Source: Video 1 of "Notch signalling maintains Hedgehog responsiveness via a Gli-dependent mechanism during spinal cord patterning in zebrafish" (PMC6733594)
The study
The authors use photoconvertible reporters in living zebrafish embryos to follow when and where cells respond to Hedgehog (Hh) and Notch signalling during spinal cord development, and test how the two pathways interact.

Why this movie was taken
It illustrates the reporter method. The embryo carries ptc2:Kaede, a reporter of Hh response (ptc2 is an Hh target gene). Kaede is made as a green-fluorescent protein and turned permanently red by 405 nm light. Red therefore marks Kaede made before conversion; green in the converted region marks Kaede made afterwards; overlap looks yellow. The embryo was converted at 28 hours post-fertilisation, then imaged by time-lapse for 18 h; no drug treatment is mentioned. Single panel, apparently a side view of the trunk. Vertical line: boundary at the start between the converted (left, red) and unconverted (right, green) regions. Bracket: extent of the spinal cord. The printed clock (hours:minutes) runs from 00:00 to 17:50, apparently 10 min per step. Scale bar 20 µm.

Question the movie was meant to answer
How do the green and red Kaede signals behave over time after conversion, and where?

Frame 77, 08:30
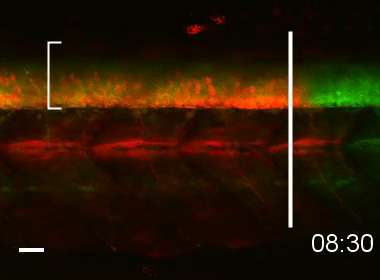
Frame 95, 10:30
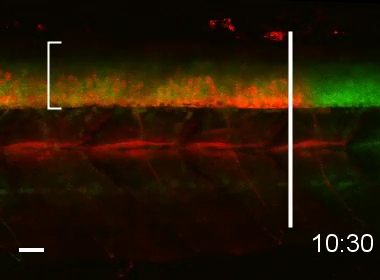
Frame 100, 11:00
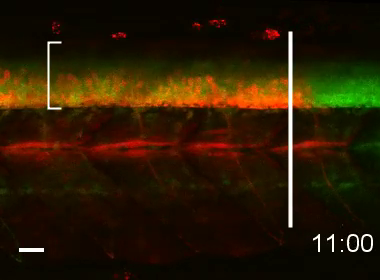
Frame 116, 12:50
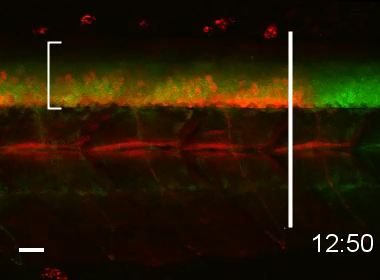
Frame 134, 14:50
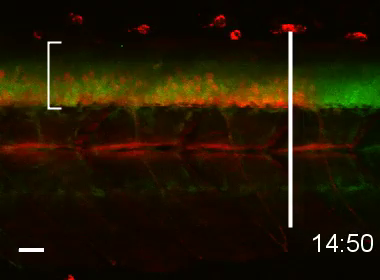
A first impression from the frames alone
New reporter ends lower next to the presumed Hedgehog source than further from it. Seen: at the start the labelled signal is strongest ventrally. Late in the movie, the tissue just above the ventral band looks richest in new Kaede, while the ventral edge stays dominated by old Kaede. The earlier notes put new Kaede at about two-thirds of the unconverted level ventrally and nearly equal to it mid-cord. Known: vertebrate Hedgehog comes from the floor plate and notochord, so a simple distance gradient predicts the opposite order. Inference: the ventral-most cells may have lowered their response after strong early signalling, or many may be differentiated cells that keep old protein. A larger old stock, channel saturation or depth could also produce this pattern.

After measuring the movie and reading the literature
Hedgehog response fades earliest near its source
In this fish embryo the lower edge of the spinal cord, nearest the presumed Hedgehog source, at first holds the most new reporter but ends with less than the tissue just above it, an early ventral shut-off that the source paper already reports and plots.

What this movie cannot test comes first: it is a side projection of one embryo without cell markers, so it cannot show whether each ventral cell lowers its response or whether switched-off neurons are mixed with responsive progenitors.

Hedgehog comes from the notochord and floor plate (established knowledge), so a plain distance gradient predicts most new reporter in the lowest cord. The first reader saw the reverse late in the movie. It is there, and the paper already explains it.

Aligned to the ventral edge of the cord, new green Kaede starts ventral-high in 14 of 18 column blocks and ends mid-high in 14 of 18; the mid/ventral ratio rises in 17 of 18, on average from 0.85 to 1.23. The band 5-8 um above the edge gains slightly faster than the band 11-14 um above it in the first two hours (8.0 vs 7.0 per hour), about as fast until 11 h, and far slower afterwards (0.7 vs 3.0; 16 of 18 blocks). Two results temper this: the very lowest band was never the faster, perhaps from edge blur, and four blocks still ended ventral-high. The unconverted part stays ventral-high but also shifts towards mid-cord.

The obvious artefacts fail. Green never clips. Bleed from red would brighten ventral green, and ventral gain does not follow local red. Red declines at a similar pace in both bands, so faster protein loss is not evident; that ventral production falls is therefore an inference.

Video 2, another embryo converted at 48 hpf and seen in cross-section, agrees: ventral green is below the peak above the canal in 521 of 521 adjoining slices, with a median of half, while red is higher there in 475.

The paper's Discussion says the ventral cord has the highest early response but ends it sooner, and compares this with floor plate induction. Figure 2 marks terminated ventral cells, although its example embryo peaks above the canal already at the earliest stages; the four-embryo supplement shows the ventral-to-dorsal change. By 84-90 hpf almost only red remains, and drug tests show that new green depends on Hedgehog. The 2012 study showed KA'' neurons switching off beside responsive progenitors, which favours a substantial mix.

All that is left as new is finer timing in one embryo.

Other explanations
1. Red-to-green bleed or residual green (0.03 as the cause): would add green where red is brightest. Worst-case subtraction widens the gap (ventral 95.9 to 71.7, mid 113.4 to 95.5).
2. Clipping, energy transfer, or red masking green (0.04): green is unclipped; across 18 blocks ventral gain does not track starting red (rho 0.001), and mid/ventral is alike in low- and high-red blocks (1.22 vs 1.21). Weak test, as blocks are few.
3. Drift, tilt or depth (0.05): the edge moves about 3 px, but the effect survives alignment and green moves relative to red. Depth can alter the size; sections argue against it as the cause. Edge blur can lower the 2-6 px band.
4. Only a larger old stock (0.05 as the whole cause): affects the colour ratio, but absolute green gain also falls.
5. Cell composition, red neurons among responsive progenitors: not exclusive, probably much of the mechanism; reported in PMC3369957; not tested in this movie.
6. Different body-axis position of the unconverted part: affects the normalised ratio, not the change within the converted part. That part also shifts towards mid-cord, so it is no unchanging baseline.

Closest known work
Nearest: PMC6733594, the source (opened): same reporter and same conclusion. Left as new: only continuous timing in one embryo.
PMC3369957 (passages opened): Ptc1-Kaede shows KA'' cells in the lateral floor plate red-only while neighbouring progenitors stay responsive; explains a ventral mix.
PMC13082785 (passages opened): ptch2:kaede single-cell tracks, about 10-15 hpf; lateral floor plate rises fastest. Earlier stage; no late shut-off test.
PMC4396374 (abstract opening only): mouse Gli activity rises then falls while the Shh gradient grows.
Ribes et al. 2010 (not opened; cited in the source): floor plate needs early high Hh, then loss of response.

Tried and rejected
First bins lay too low, partly below the cord; replaced by edge-aligned profiles. Raw row peaks overstated the shift because the edge moved. Outline detection in Videos 2 and 3 failed, so fixed columns were used. My earlier statement that net gain reverses at 5-9 h was wrong: the bands are nearly equal from 2 to 11 h. Repeats, dim frames, clipping, bleed and local red were tested and do not explain the pattern.

